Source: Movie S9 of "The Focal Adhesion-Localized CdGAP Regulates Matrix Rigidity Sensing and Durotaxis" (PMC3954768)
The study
The authors use siRNA to deplete cdGAP, a focal adhesion protein that inactivates the GTPases Rac1 and Cdc42, in human U2OS osteosarcoma cells, and test how the cells behave on surfaces of different stiffness.

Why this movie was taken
It is the control condition (non-specific siRNA) of an assay in which cells are plated where a rigid glass coverslip meets soft PDMS gel (about 1 kPa). Both surfaces are coated with fibronectin. Single panel, phase contrast, 10X objective, no fluorescent marker. Labels in the first frame give rigid glass above and soft PDMS below; the drawn red line is the interface. Coloured dots and lines drawn on the frames appear to mark individual tracked cells; the paper gives no colour key. Cells were plated four hours before imaging in serum-containing medium at 37°C. One frame every 10 min, imaged for about 16 h, played at 10 frames per second. No clock or scale bar visible in the frames supplied.

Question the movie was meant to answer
How do control cells move in relation to the boundary between the soft and rigid surfaces?

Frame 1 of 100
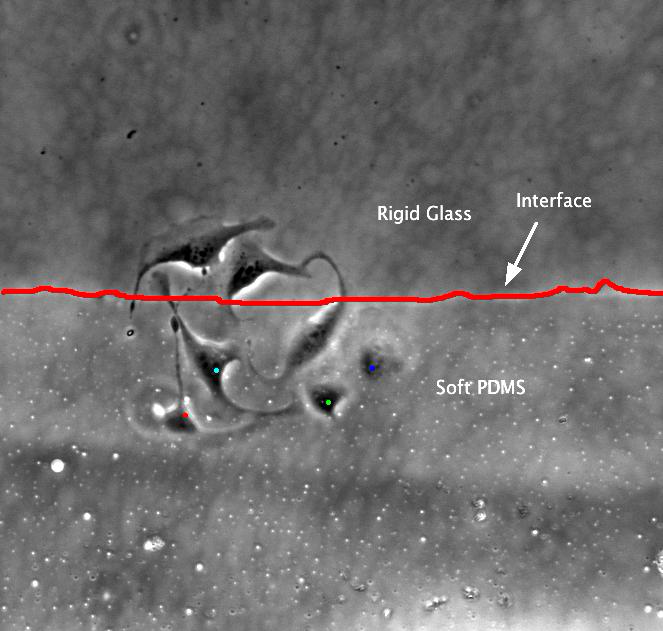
These U2OS cells are reading the stiffness of the surface beneath them. Integrins grip the fibronectin, actomyosin pulls on those grips, and the resistance feeds back on adhesion growth and on Rac1 and Cdc42, which drive actin protrusion at the front. Work in other cells shows that rigid surfaces let adhesions mature under load, whereas a gel of about 1 kPa yields, so many cell types drift toward the stiffer side (durotaxis). In these controls cdGAP is still present to switch off Rac1 and Cdc42 at adhesions, so the movie sets the baseline for whether cells cross toward glass.

About four hours after plating, the cells have already attached and polarised to differing degrees in a loose cluster astride the boundary. Two cells on glass are spread and elongated, with drawn-out ends and concave edges that suggest contractile tension between anchored points. All four tracked cells have their bodies on the gel. Two of these are compact with little visible protrusion, while another extends a process up to the boundary and apparently onto glass. An untracked gel cell also has a thin arm arching across it. Such cells could be pulling on both surfaces at once, but a single frame cannot tell a leading protrusion from a trailing tail, so direction of travel remains open.

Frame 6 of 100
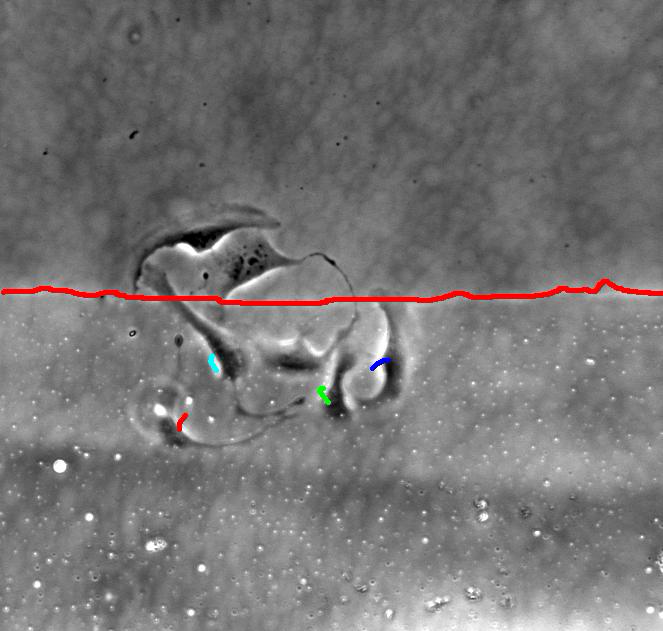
The gel cells are now polarising, and soft PDMS clearly does not stop them protruding. Over about 50 minutes the compact tracked cell farthest from the cluster draws out into a curved, elongated shape whose arm reaches the boundary, and its compact neighbour also extends toward glass. Rac1- and Cdc42-driven actin assembly probably powers these extensions, although neither GTPase is visible here.

The cell already bridging to glass keeps a stout arm across the boundary while its rear process on the gel thins, as expected if its glass-side grip holds better under contraction. Not every link to the boundary leads, however: the untracked cell's arm thins to a beaded strand as its body turns and shifts deeper into the gel, so it looks like a trailing tail. The lowest tracked cell's slender process pulls back, and its body drifts slightly away from the boundary.

No tracked body has crossed, so durotaxis is not yet shown. On glass, the upper cell advances a broad lamella away from the gel.

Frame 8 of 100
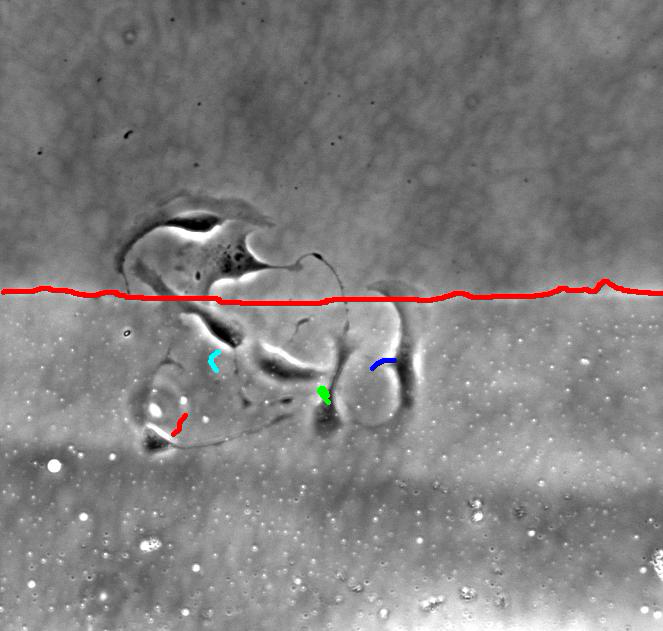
The gel cells are now being sorted by where their grip holds. The cell bridging the boundary lets go at the rear: its gel-side process collapses to a thread and detached fragments, and the body then moves toward glass, mostly in the last 10 minutes, while the arm on glass stays put. Contraction against a firm front anchor, breaking the weaker rear adhesions, would explain this abrupt shift, and it supports the earlier idea of a stronger glass-side grip.

The farthest tracked cell has fanned out a lamella just over the boundary and narrowed behind it, so it is probably gaining adhesion on glass.

Its neighbour instead shifts slightly deeper into the gel and stretches its arm thin. The untracked cell has now let go of its beaded strand, and this arm meets the strand's lower end while still on gel. The two look continuous, but the neighbour has met another cell's tail rather than clearly gripped glass. The lowest cell also drifts away, trailing a fine tail. No tracked body has crossed yet. On glass, the upper cell keeps advancing outward.

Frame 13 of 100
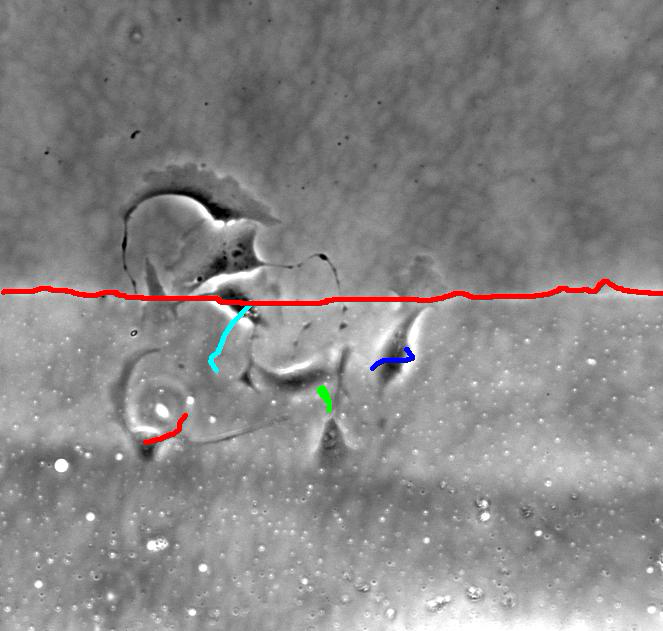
The cell bridging the boundary is now being hauled onto glass: its body advances steadily for about 50 minutes until it straddles the line, and a faint new lamella spreads ahead of it. This is the clearest durotaxis-like movement so far, probably contraction against firm glass-side adhesions. Correcting the earlier note, its rear is not fully free, because a thread still ties it to a small foot on the gel.

The farthest tracked cell shows the same sequence, front grip then rear failure. Its lamella holds on glass while its long gel tail stays out, then snaps in within about 10 minutes, shortening the cell, though the body barely advances. Such a sudden recoil suggests tension released as rear adhesions gave way.

Its neighbour goes the other way. Its arm stops short of the line, parts from the untracked cell's abandoned strand within about 20 to 30 minutes and thins, while the body flares into a broad edge deeper in the gel. Having gained no clear foothold on glass, it probably had little stiffness difference to respond to. The lowest cell drifts slightly away, yet thickens a curved arm toward glass.

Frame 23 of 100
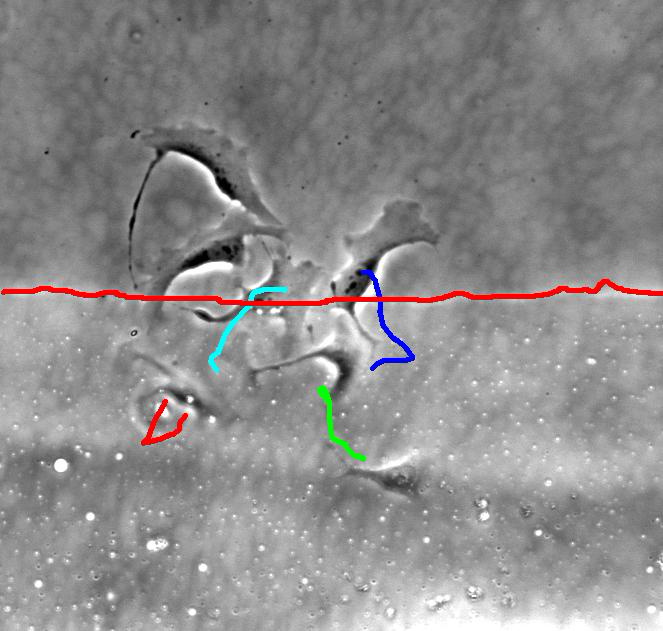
The farthest tracked cell completes the first clear crossing onto glass. Its lamella keeps widening there while the body follows, fastest over about 40 minutes mid-interval, leaving a thin tail back to the gel. The front held before the body moved, so contraction against firm glass-side adhesions probably pulled it across. cdGAP's restraint of Rac1 and Cdc42 evidently does not prevent this.

The cell I called hauled onto glass stalls at the line. It spreads a thin lamella over both surfaces and shifts sideways along the boundary, perhaps obstructed by its glass neighbour or still held by grip on the gel.

The neighbour whose arm fell short of the line draws in its tail, then turns and crawls deeper into the gel. Without a foothold on glass it probably has no stiffness difference to sense, so its direction may be random. The untracked gel cell, still on uniform gel, turns and draws out a long, thin arm. The cell that had been drifting away withdraws its curved arm, then reverses modestly toward the boundary but stays on gel.

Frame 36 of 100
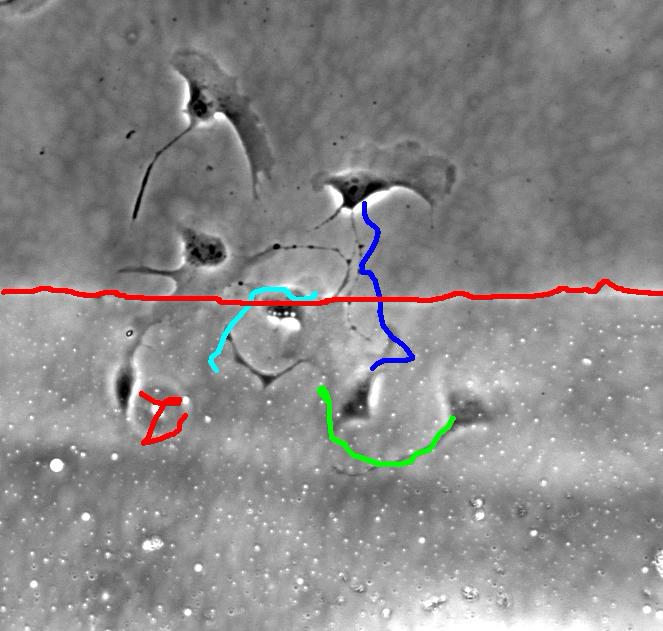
The farthest tracked cell, the first to cross, now migrates well into the glass. Its body barely moves for about 40 minutes, then advances steadily once its gel-side tail has thinned to beaded retraction fibres, while its front broadens into a wide lamella. Rear release, rather than front protrusion, probably set the timing. The upper glass cell does likewise: its long tail frees its far end late, and the body then shifts away from the boundary.

Crossing is not guaranteed by contact with glass. The cell I described as hauled onto glass has slipped back, its body now just on the gel side as its glass-side arm thins to a beaded strand; that grip was probably weaker than I inferred.

The tracked neighbour crawling deeper into gel curves round and heads partway back, which fits undirected wandering on a uniform surface. The cell that had reversed moves sideways and extends a process toward the boundary, but its body remains on gel.

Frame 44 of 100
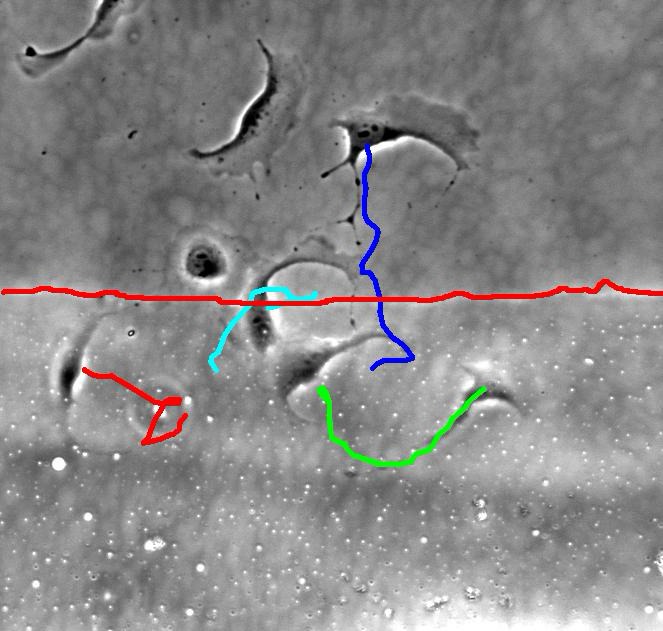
The cell that slipped back is gripping glass again. Its body presses up to the line for about 20 minutes, drops back onto gel, then turns perpendicular to the boundary as a broad arched lamella spreads on glass. The body stays mostly on gel, so my "weak grip" reading needs softening: the cell renews its glass contact, although contact still has not become crossing. The long curved arm lying beneath it on gel belongs to the untracked gel cell, which withdraws it over about 30 to 50 minutes and moves its body in behind it, as a cell pulling itself toward its own anchor might.

The glass neighbour beside the line withdraws its arms, leaving fine fibres, and compacts into a rounded cell with only a faint halo. Dark nucleolus-like bodies remain visible inside it, so this is probably an interphase contraction rather than mitotic rounding.

The first crosser keeps moving deeper into glass behind a persistent lamella. The upper glass cell retracts its long tail and reorganises into a crescent that shifts sideways, so glass cells need not head straight away from gel.

Among gel cells, the wanderer continues back toward the boundary, whereas the lowest cell travels mainly along it despite its process reaching the line. Thus only one tracked cell has fully crossed.

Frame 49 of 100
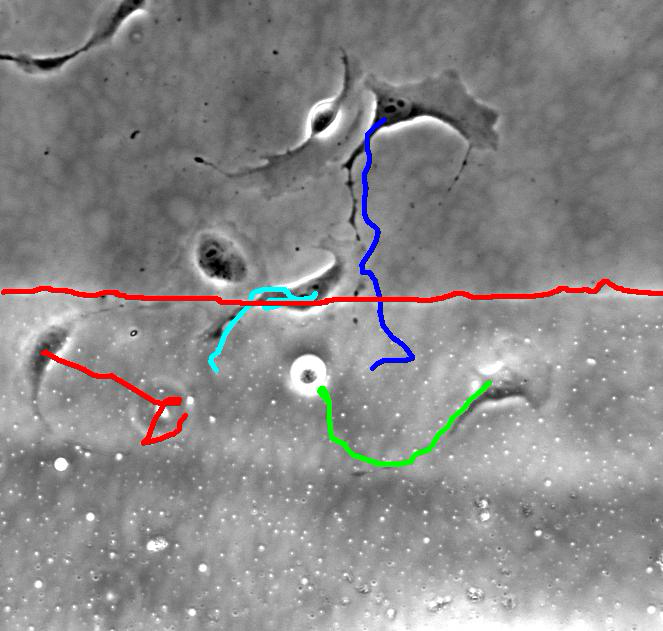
The cell that slipped back is now shifting its body across the line. Its nucleus-bearing part sat on gel, then slid along the boundary and onto the glass edge within about 30 minutes, leaving a short tail on gel. The arched lamella collapsed as the body came forward, so contraction against the renewed glass adhesions probably supplied the pull. This would be the second tracked crossing, if it holds.

The untracked gel cell instead loses its grip: its long arm withdraws, leaving a fragment, and its flat body rounds into a bright ball within about 20 minutes. Mitotic rounding fits this, but so does detachment. The glass neighbour spreads again as a single cell, with nucleoli still apparent, so its compaction was a passing contraction.

The upper glass cell thickens its body between thin, spread ends while moving sideways toward the first crosser, which shifts modestly away. Contact may contribute. The lowest cell edges toward the boundary, and the wanderer barely moves; both remain on gel.

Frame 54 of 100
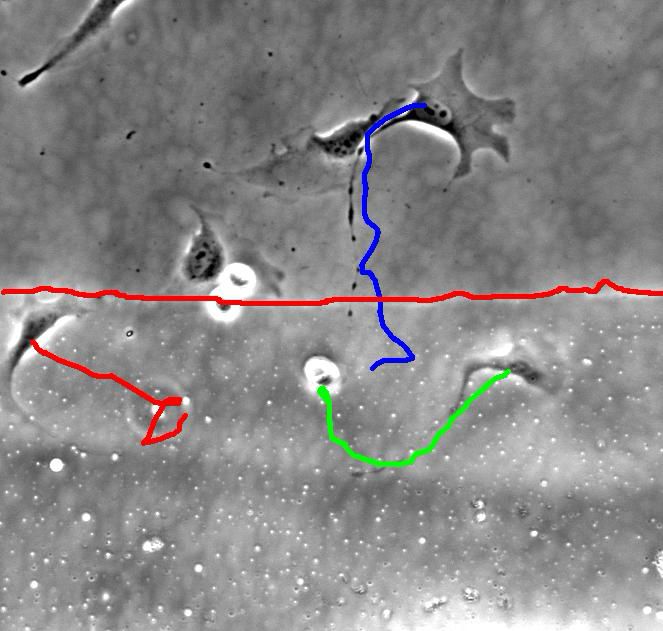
Mitosis now interrupts migration in two cells. The untracked gel cell, already a ball, pinches into two lobes, settling that its rounding was mitotic and showing that 1 kPa PDMS permits division. The tracked cell astride the boundary stays elongated at first, then rounds within about 10 minutes. It is a paired ball about 30 minutes later, fitting late cytokinesis. In other cells, mitosis dismantles most focal adhesions while cortical actomyosin tension rounds the cell, which would remove the grip needed to sense stiffness.

The second crossing therefore did not hold: rounding drew this body back along the line, leaving one presumptive daughter on glass and the other on the boundary. The earlier lamella collapse may have been partly premitotic retraction rather than pull.

The first crosser now moves sideways behind a lobed lamella, while the upper glass cell flattens against its rear; contact may steer it. The lowest cell fans a broad edge up to the boundary, and the wanderer edges slightly toward it; both bodies remain on gel.

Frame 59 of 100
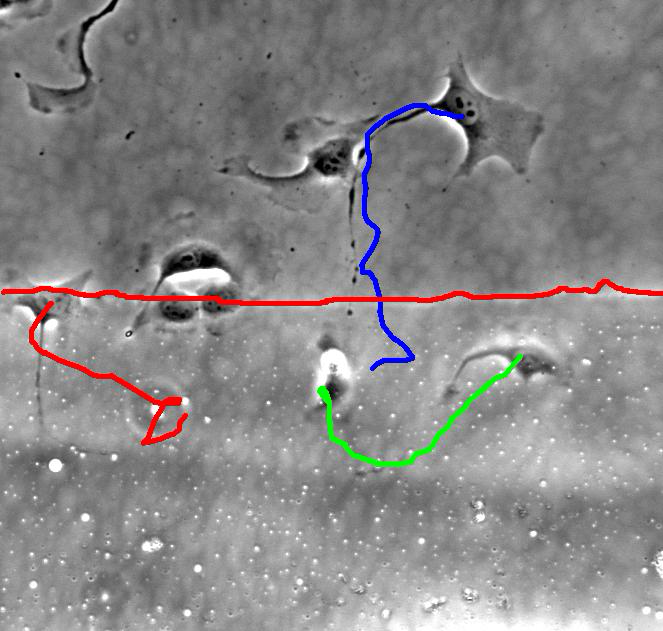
The lowest tracked cell now climbs to the boundary. Its body advances to straddle the line over about 50 minutes, lamella spreading on glass while its thick gel-side tail thins into a straight, taut thread. This again fits front grip with rear release, but its tracked point has not crossed.

Both divisions pass into daughter respreading. The boundary pair swings parallel to the line and flattens within about 20 to 30 minutes, showing nucleoli, as adhesions presumably rebuild. Neither daughter has kept a clear foothold on glass alone, so the earlier glass/boundary split was temporary; the glass neighbour, now arched against them, may obstruct them. The gel pair respreads more slowly, one daughter flattening first while its sister stays mostly round. Softness could slow spreading, but one pair on each surface cannot show that.

On glass, the first crosser advances sideways, drawing its rear into a thin strand, while the upper cell's body shifts slightly the other way, consistent with contact repulsion. The wanderer edges nearer the line, still on gel.

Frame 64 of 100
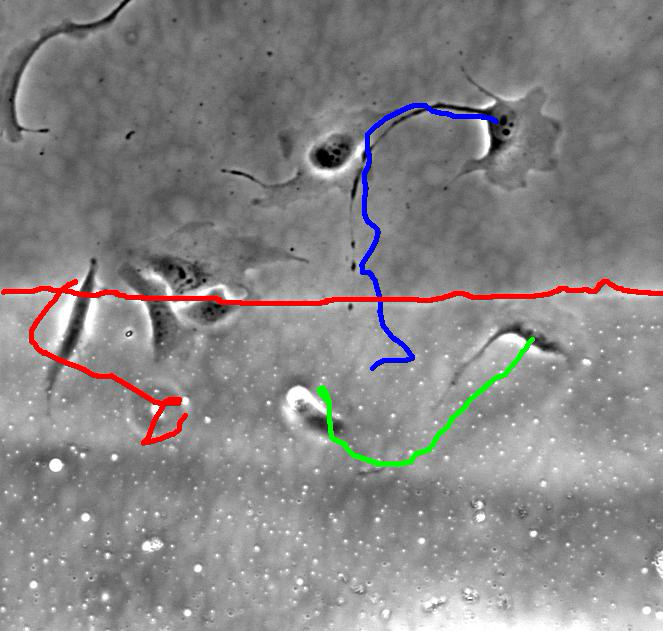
The lowest tracked cell shows that touching glass still does not guarantee crossing. Its spread front narrows to a thin tip on glass, while its body pivots into a dense spindle perpendicular to the boundary, mostly on gel, even though its track mark has passed the line. My front-grip, rear-release reading was premature: the two ends now probably pull against each other, with no clear winner.

The daughters at the boundary separate over about 30 minutes. One elongates across the line with a broad foot pushing into the gel, while its sister flattens beside the boundary. Migration polarity is thus returning, but not with a shared preference for glass. The glass neighbour extends a lamella and pointed process away from them, perhaps as contact is relieved.

The gel pair pivots deeper into gel, at least one daughter still bright and rounded. On glass, the first crosser advances steadily and stretches its tail, while the upper cell withdraws its lamella and compacts around visible nucleoli; this could be premitotic or simple retraction. The wanderer nears the line, still on gel.

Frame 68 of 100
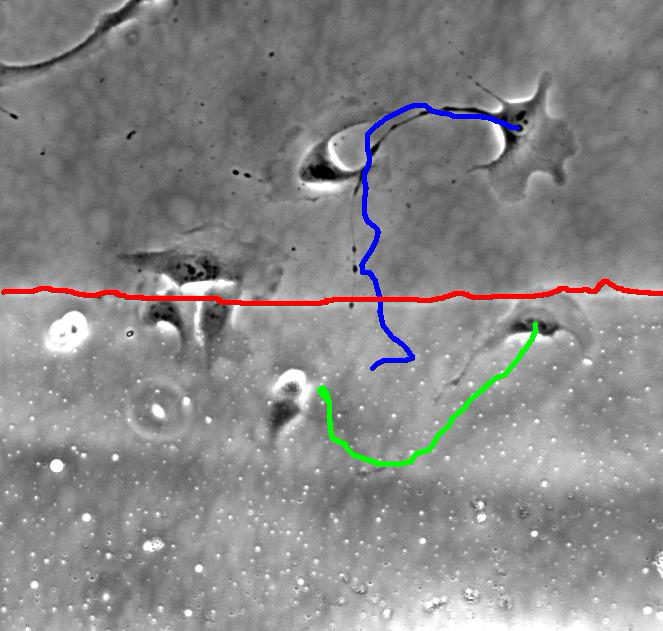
Mitosis ends the lowest tracked cell's attempt at the boundary. Its spindle collapses within about 10 minutes into a bright ball on gel, giving up its glass tip. A dark central clump, probably condensed chromosomes, becomes two masses in a lobed cell about 30 minutes later, fitting anaphase or early cytokinesis. Correcting the earlier note, its narrowing was probably at least partly premitotic retraction rather than a pure tug between two ends. Division has again interrupted a cell before it committed to glass.

The boundary daughters now polarise into gel: one withdraws its glass-side end while its sister turns perpendicular and extends a process away from the line. The glass neighbour lies across their path, so contact repulsion may outweigh any stiffness cue.

On glass, the upper cell re-extends as a crescent, arguing against premitosis, while the first crosser advances slightly. The wanderer fans a thin lamella up to the boundary, its body still on gel. One gel daughter remains rounded beside its flatter sister.

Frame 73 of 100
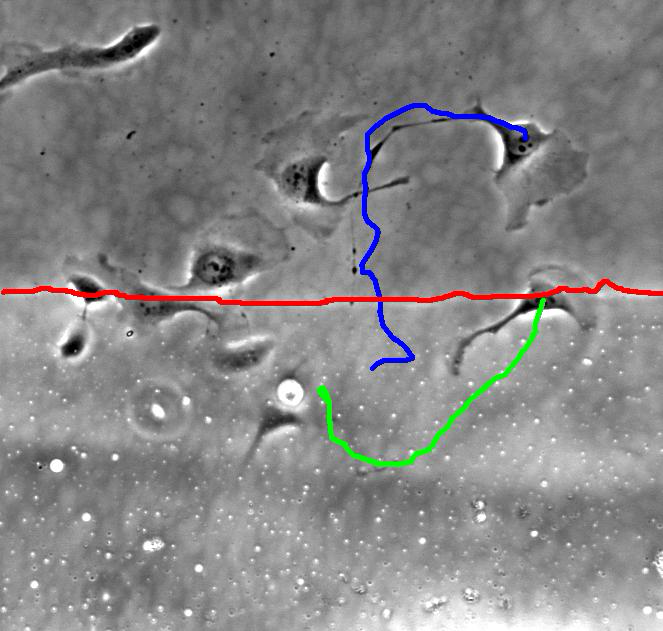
The wanderer now reaches glass: its body climbs to the line over about 50 minutes, mostly in the last 30, behind a small lamella on glass, while its gel-side tail stays drawn out. Glass-side grip probably helps pull it, but it had been heading this way before contact, so wandering alone could have brought it here. It straddles the line and has not crossed.

The lowest cell's division completes. Its daughters separate within about 20 minutes, joined by a thin strand, probably an intercellular bridge or retraction fibre. One moves up to straddle the line while its sister stays on gel.

Correcting the earlier note, only one older boundary daughter commits to gel, breaking its glass link; the other extends back onto glass as the glass neighbour withdraws its near end and polarises away, which fits released contact.

On glass, the upper cell spreads a lamella away from the first crosser. One gel daughter is still a bright ball more than three and a half hours after its mother cleaved, although its sister has spread, so softness alone cannot explain it; poor attachment or failing health is possible.

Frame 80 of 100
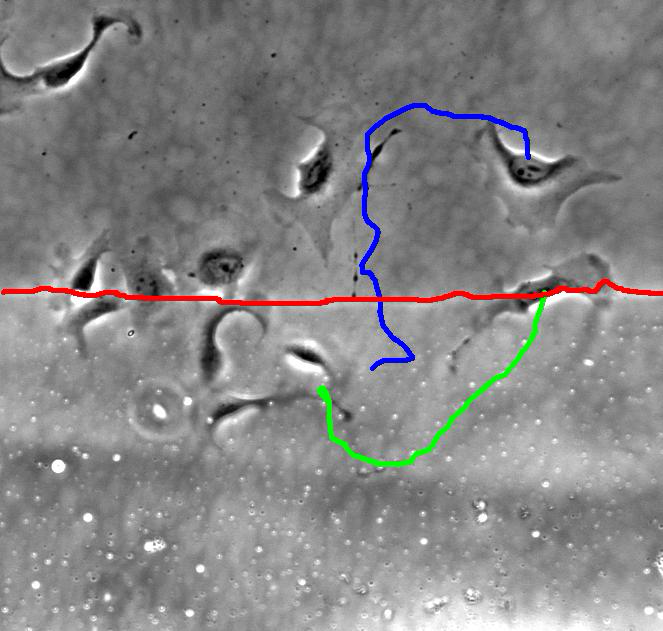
Both recent divisions are returning to migration. The gel daughter that stayed a bright ball flattens within about 20 minutes and becomes a spindle, so my suspicion of failing health was wrong: it was delayed in rebuilding adhesions, and its cause remains unclear. The lowest cell's daughters also respread; one elongates with its body on glass, while its sister climbs to the gel edge.

The older boundary daughter withdraws its long gel arm within about 20 minutes and now lies mainly on glass, consistent with contraction releasing weaker gel adhesions. Its sister, which I called committed to gel, turns and sends an arm back to the boundary, so that choice was reversible; its body stays on gel.

The wanderer spreads along the glass edge as its gel tail thins to beaded remnants, but its body still straddles the line. On glass, the first crosser frees its long tail and curves modestly back toward the boundary behind its lamella. Away from the interface, stiffness is uniform, so glass probably retains cells without directing them.

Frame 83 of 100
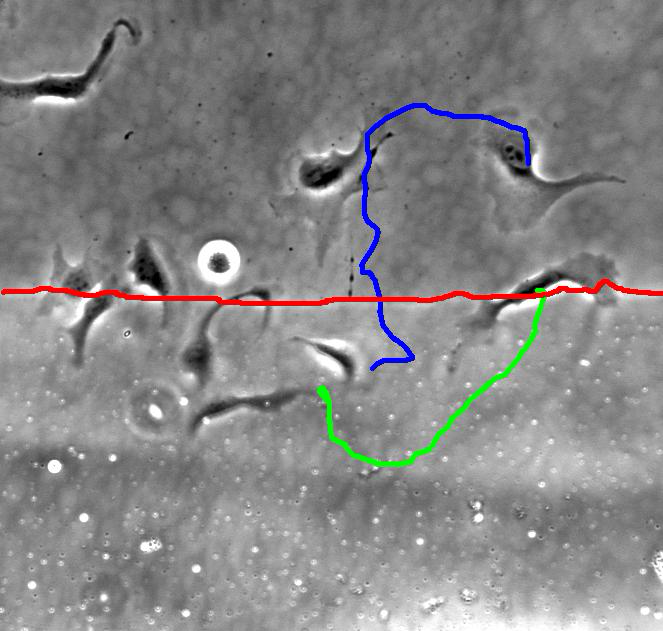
An untracked glass cell beside the boundary, probably the old glass neighbour, is probably entering mitosis. It is flat, then rounds into a halo-edged ball within about 10 minutes and holds its place for about 20 more. Its dark, granular centre could be condensed chromosomes, but without a visible cleavage, detachment remains possible. If mitotic, rigid glass does not prevent the rounding seen on gel.

The gel sister of the older division lifts its curved arm over the line onto glass, while its compacting body stays on gel: contact, but no pull yet. The other older daughter turns perpendicular to the line, then draws its body further onto glass, leaving only a thin gel tail, which again fits rear release against firmer grip.

The wanderer's dense body edges onto glass behind its lamella, though its rear still grips gel. The first crosser's body shifts away from the boundary while its lamella persists, so its turn back was not sustained. The gel pair stays elongated on gel.

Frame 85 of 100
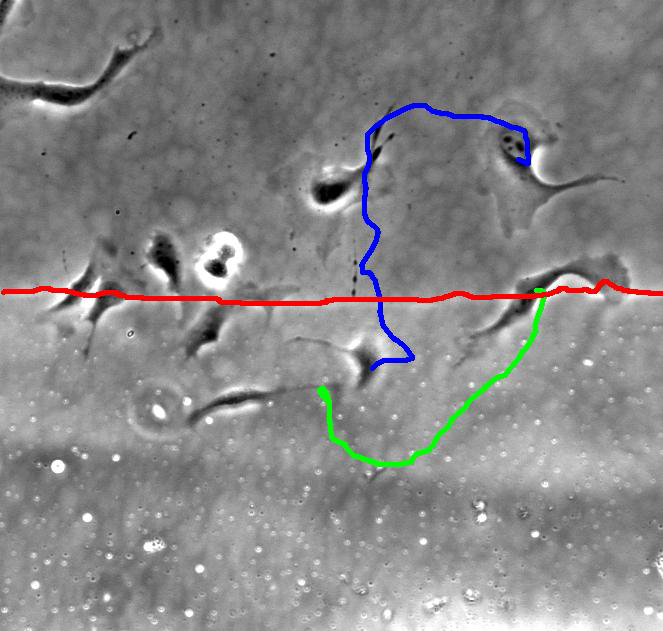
The untracked glass cell divides, confirming that its rounding was mitotic. Within 10 minutes the ball pinches into two lobes with separate dark masses, fitting anaphase and cytokinesis, so cells complete cleavage on glass as well as on gel.

The gel sister of the older division now shows the pull missing before. Its arm broadens into a thin lamella on glass, then its body shortens toward the line, mostly in the last 10 minutes, still on gel. Contraction against new glass adhesions probably draws it forward. Its sister shifts slightly farther onto glass.

The wanderer is less committed than I wrote: its front extends along glass and its rear narrows to a tail, but its dense body lies back toward gel. The lowest cell's daughters also disagree, one climbing to straddle the line while the other reaches back onto gel.

One of the gel pair moves sideways, fanning a new edge and trailing a thin process. On glass, the upper cell withdraws its lamella and compacts; the first crosser barely moves.

